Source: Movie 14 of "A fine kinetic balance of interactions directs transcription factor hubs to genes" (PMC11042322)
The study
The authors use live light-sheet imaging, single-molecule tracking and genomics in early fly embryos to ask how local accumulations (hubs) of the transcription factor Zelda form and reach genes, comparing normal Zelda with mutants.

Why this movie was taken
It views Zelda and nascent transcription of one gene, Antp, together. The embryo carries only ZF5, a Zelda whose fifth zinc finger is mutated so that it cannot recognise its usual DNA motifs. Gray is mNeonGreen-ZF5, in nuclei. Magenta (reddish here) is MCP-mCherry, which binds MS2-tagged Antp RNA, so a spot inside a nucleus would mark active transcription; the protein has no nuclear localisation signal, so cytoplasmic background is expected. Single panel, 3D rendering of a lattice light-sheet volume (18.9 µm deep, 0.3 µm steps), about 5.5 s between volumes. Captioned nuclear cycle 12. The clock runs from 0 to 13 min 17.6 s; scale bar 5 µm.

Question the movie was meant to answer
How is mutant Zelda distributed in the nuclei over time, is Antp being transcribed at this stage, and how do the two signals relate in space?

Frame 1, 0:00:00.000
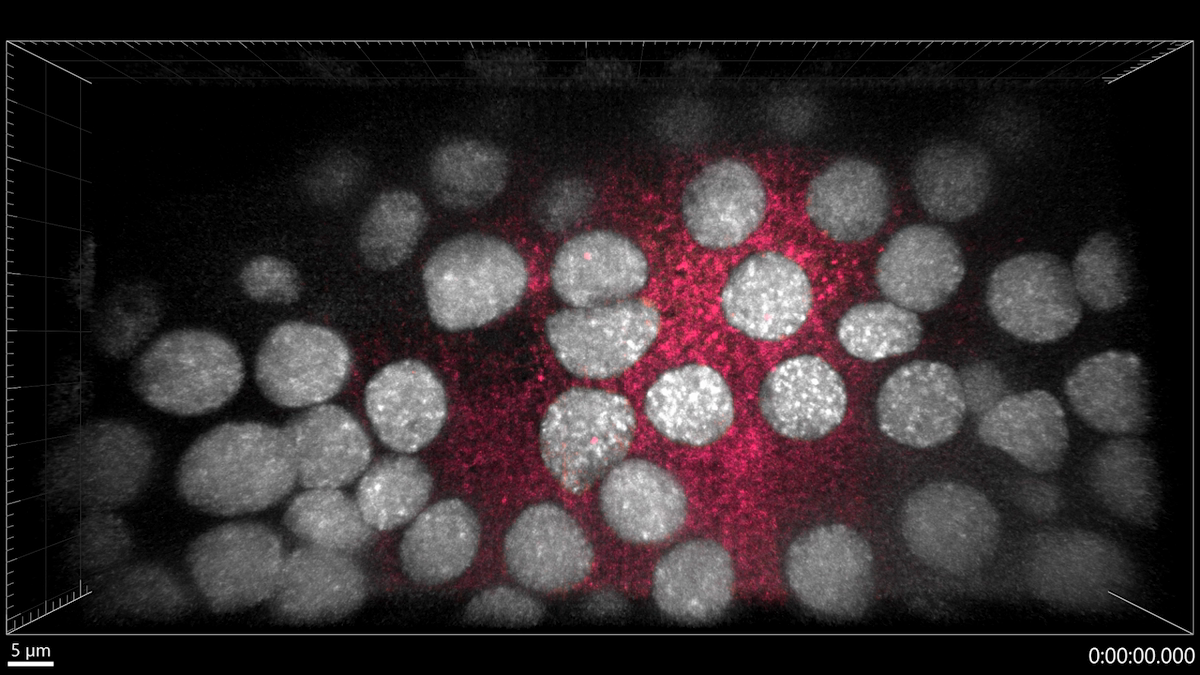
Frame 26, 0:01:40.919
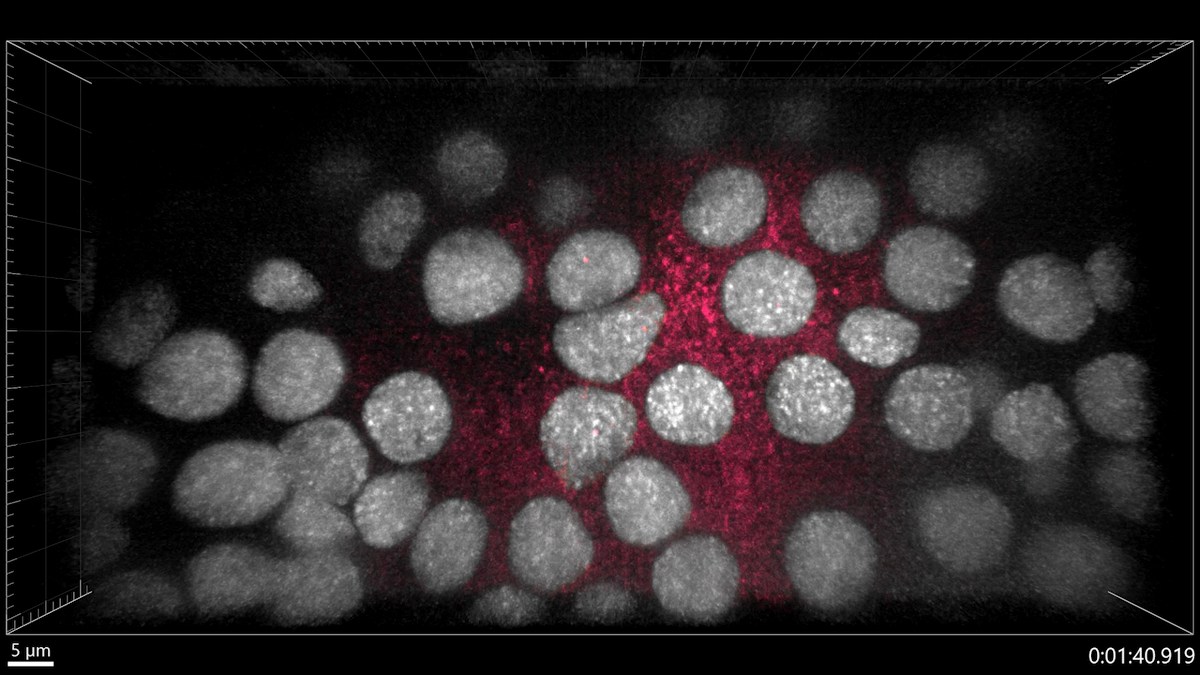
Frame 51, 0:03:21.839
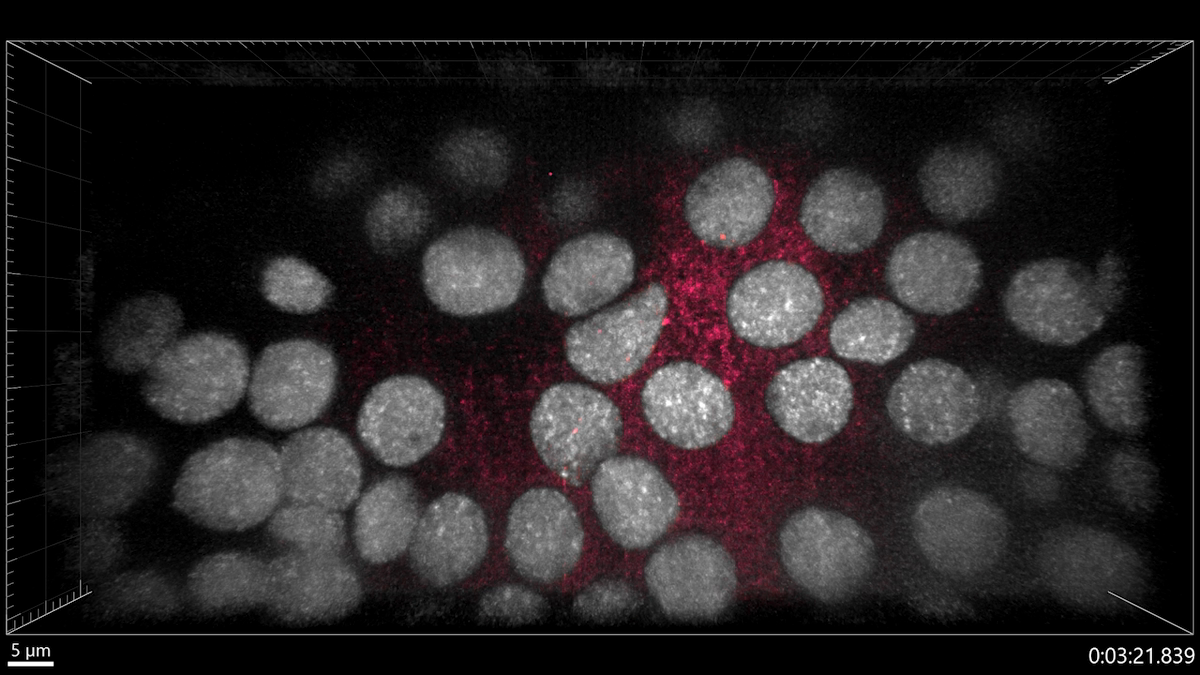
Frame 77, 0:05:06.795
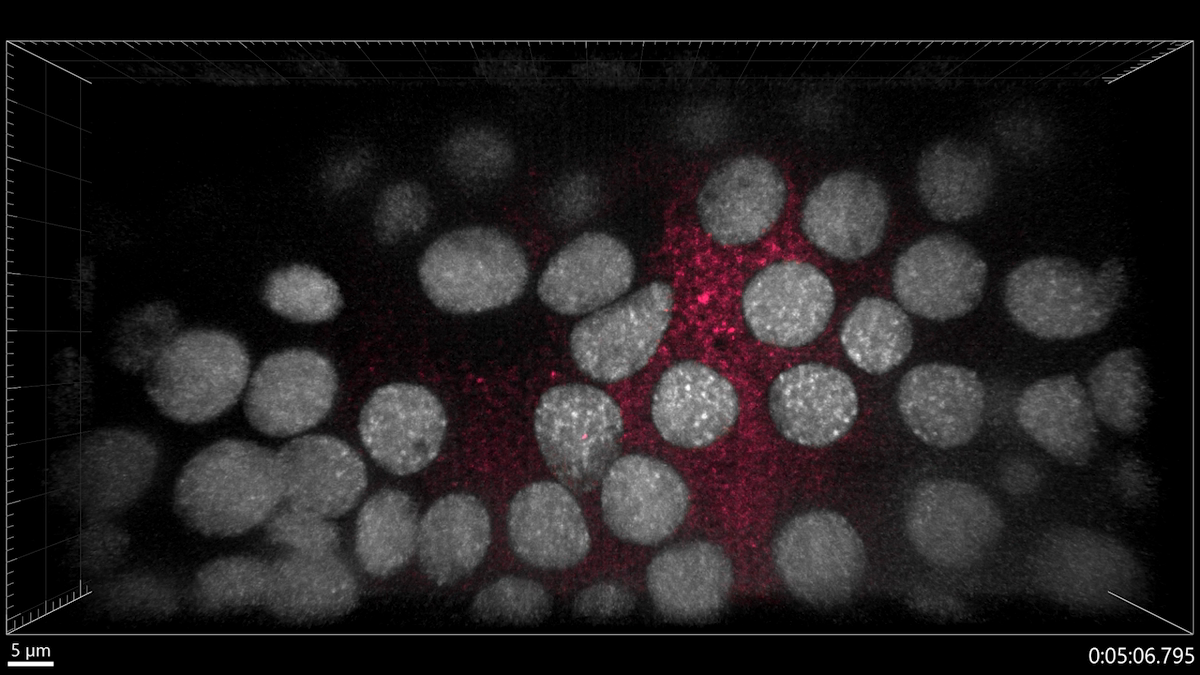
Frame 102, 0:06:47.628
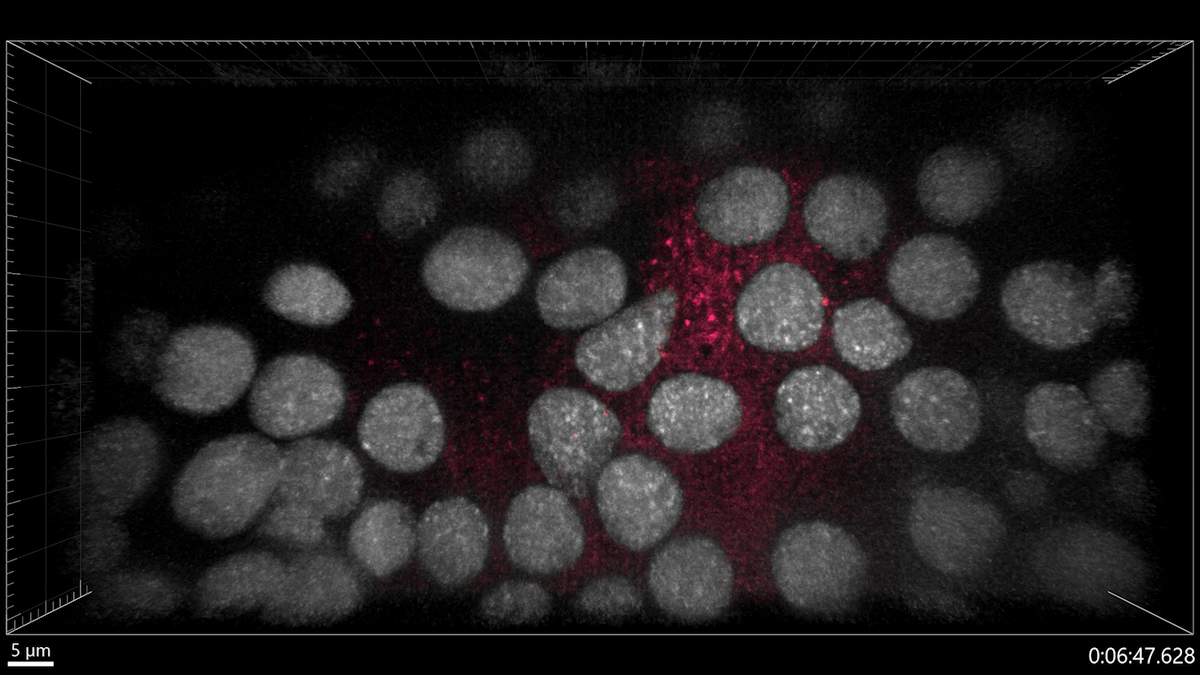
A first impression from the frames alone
More than 13 minutes of interphase with no mitotic entry in a nominal NC12 embryo. Seen: ZF5 stays nuclear, outlines stay smooth and no chromosomes condense from the first to the last volume. Per the notes, another ZF5 embryo of this study completes NC12 interphase in about 7.6 min, and the clearest round nuclei here barely grow. Inference: the embryo may be stalled late in interphase by a checkpoint, light damage or cooling, or it may be mis-staged. All Antp activity and ZF5 puncta here would then belong to an abnormally long window. A long window gives genes time that a normal short cycle would deny them, so the Antp firing may itself be a consequence of the stall.

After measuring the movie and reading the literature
Fly embryo nuclei never divide in 13 minutes
In one mutant fly embryo labelled as being in its twelfth nuclear cycle, none of ten tracked nuclei divides in over 13 minutes, nearly twice as long as that stage lasted in the one comparison embryo, so the embryo may be delayed or mislabelled, and the cause is untested.

The decisive tests could not be run: raw voxel sizes, the preceding mitosis, temperature, light dose and further ZF5 cycle-12 embryos are not in the files. What follows concerns one embryo.

Zelda leaves the nucleus at each mitosis, so nuclear ZF5 signal is a cell-cycle clock. In this movie, labelled cycle 12, none of ten tracked nuclei divides over 140 volumes and 13.3 min, and nucleus/background contrast never collapses. The same measure collapses at all three mitoses in the full-cycle ZF5 movie, so it could have seen one. Volume count and interval match the stamped time. The observation is confirmed, except that outlines are not all smooth: some nuclei are half-moon, teardrop or crowded from the first frame.

Whether this is abnormal depends on stage. In the one comparison ZF5 embryo, cycle 12 interphase lasts 7.45 min and cycle 13 lasts 16.8 min. If the label is right, this embryo is delayed at least 1.8-fold; if it is really in cycle 13, the duration is ordinary. By scale bar, size and spacing favour cycle 12 (rescaled), and Fig. S8F slices labelled cycle 12 are larger than those labelled cycle 13. Against this, the rendered frame ticks give spacing nearer cycle 13. Six of eight cleanly tracked nuclei stay within 4% in diameter, flatter than the population trend in the comparison embryo, but two grew 8 and 11%, close to what late cycle 13 would give.

I commit to a stalled or delayed embryo at about 60%, with an ordinary cycle 13 at about 25%. The cause is untested. Green signal falls 31-51% in all ten nuclei, compatible with photodamage but not evidence for it, and irregular nuclei at frame 1 mean some trouble came first. The other ZF5 embryo cycles normally, which does not support a general ZF5 delay.

The claim that Antp fires because of the stall is not supported. Antp spots are already in two nuclei at frames 2-13, and detections fall later, although bleaching confounds this and time before recording is unknown.

The paper reports Antp activity from cycle 12, with two cycle-12 embryos in Fig. S8G, and I found no mention of interphase length. Cycle-12 arrest with early zygotic transcription and nuclear disarray is already known from deliberate arrest (PMC7608951); interphase-13 arrest is known for SHMT (PMC5499137). What is left is a caution about one movie: it may not represent a normal cycle 12.

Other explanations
1. Mis-staged, ordinary nc13: about 25%. For: 13.3 min fits inside 16-17 min; tick scaling; 2 of 8 growing tracks. Against: bar-scaled size and spacing, S8F, and 6 of 8 flat tracks. 2. nc14 with nuclei lost: about 5%. For: flat size, no mitosis. Against: nuclei much larger and sparser than in Movie 7 nc14. 3. Cool imaging: about 5%; temperature during imaging not found in the passages read. Against: slow growth, not near-constant size, is expected (inference). 4. Clock or splice error: below 2%; volumes times interval match. 5. ZF5-specific or checkpoint delay as the cause: untested; 1 of 1 other ZF5 embryo cycles through nc12 and nc13.

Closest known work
Nearest: PMC7608951 (opened). Embryos arrested in cycle 12 by cyclin knockdown activate zygotic genes; MS2-reported kni transcription appears earlier than in controls; some cycle-12 arrests show nuclear disarray. Same: long cycle-12 interphase, transcription, disordered nuclei. Different: deliberate arrest, normal Zelda, no Antp result in passages read. PMC5499137 (opened): SHMT germline-clone embryos arrest in interphase 13 with largely normal zygotic gene onset. Different gene and cycle. Abstracts only: PMC10620154 (light prolongs mitosis in human cells), PMC9667882. Left as new: only that this one published nc12 Antp ZF5 movie has an unusually long interphase if its label is right.

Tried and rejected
Staging by size, spacing and count: split by calibration, not decisive. First diameters in a check used the bar's end position instead of its length; rescaled. One tracking run failed for memory, repeated in a check. The single-nucleus tracker was not run on Movie 7 nc13, so the growth comparison uses population medians. Red-spot counts as an Antp onset test: falling, confounded by bleaching and bleed, detector not validated. Zoomed Movies 13 and 16 not used for size because their bars give implausible nuclei. Movie 15 also falls between stages by tick scaling, so a shared calibration or field-position offset is possible.

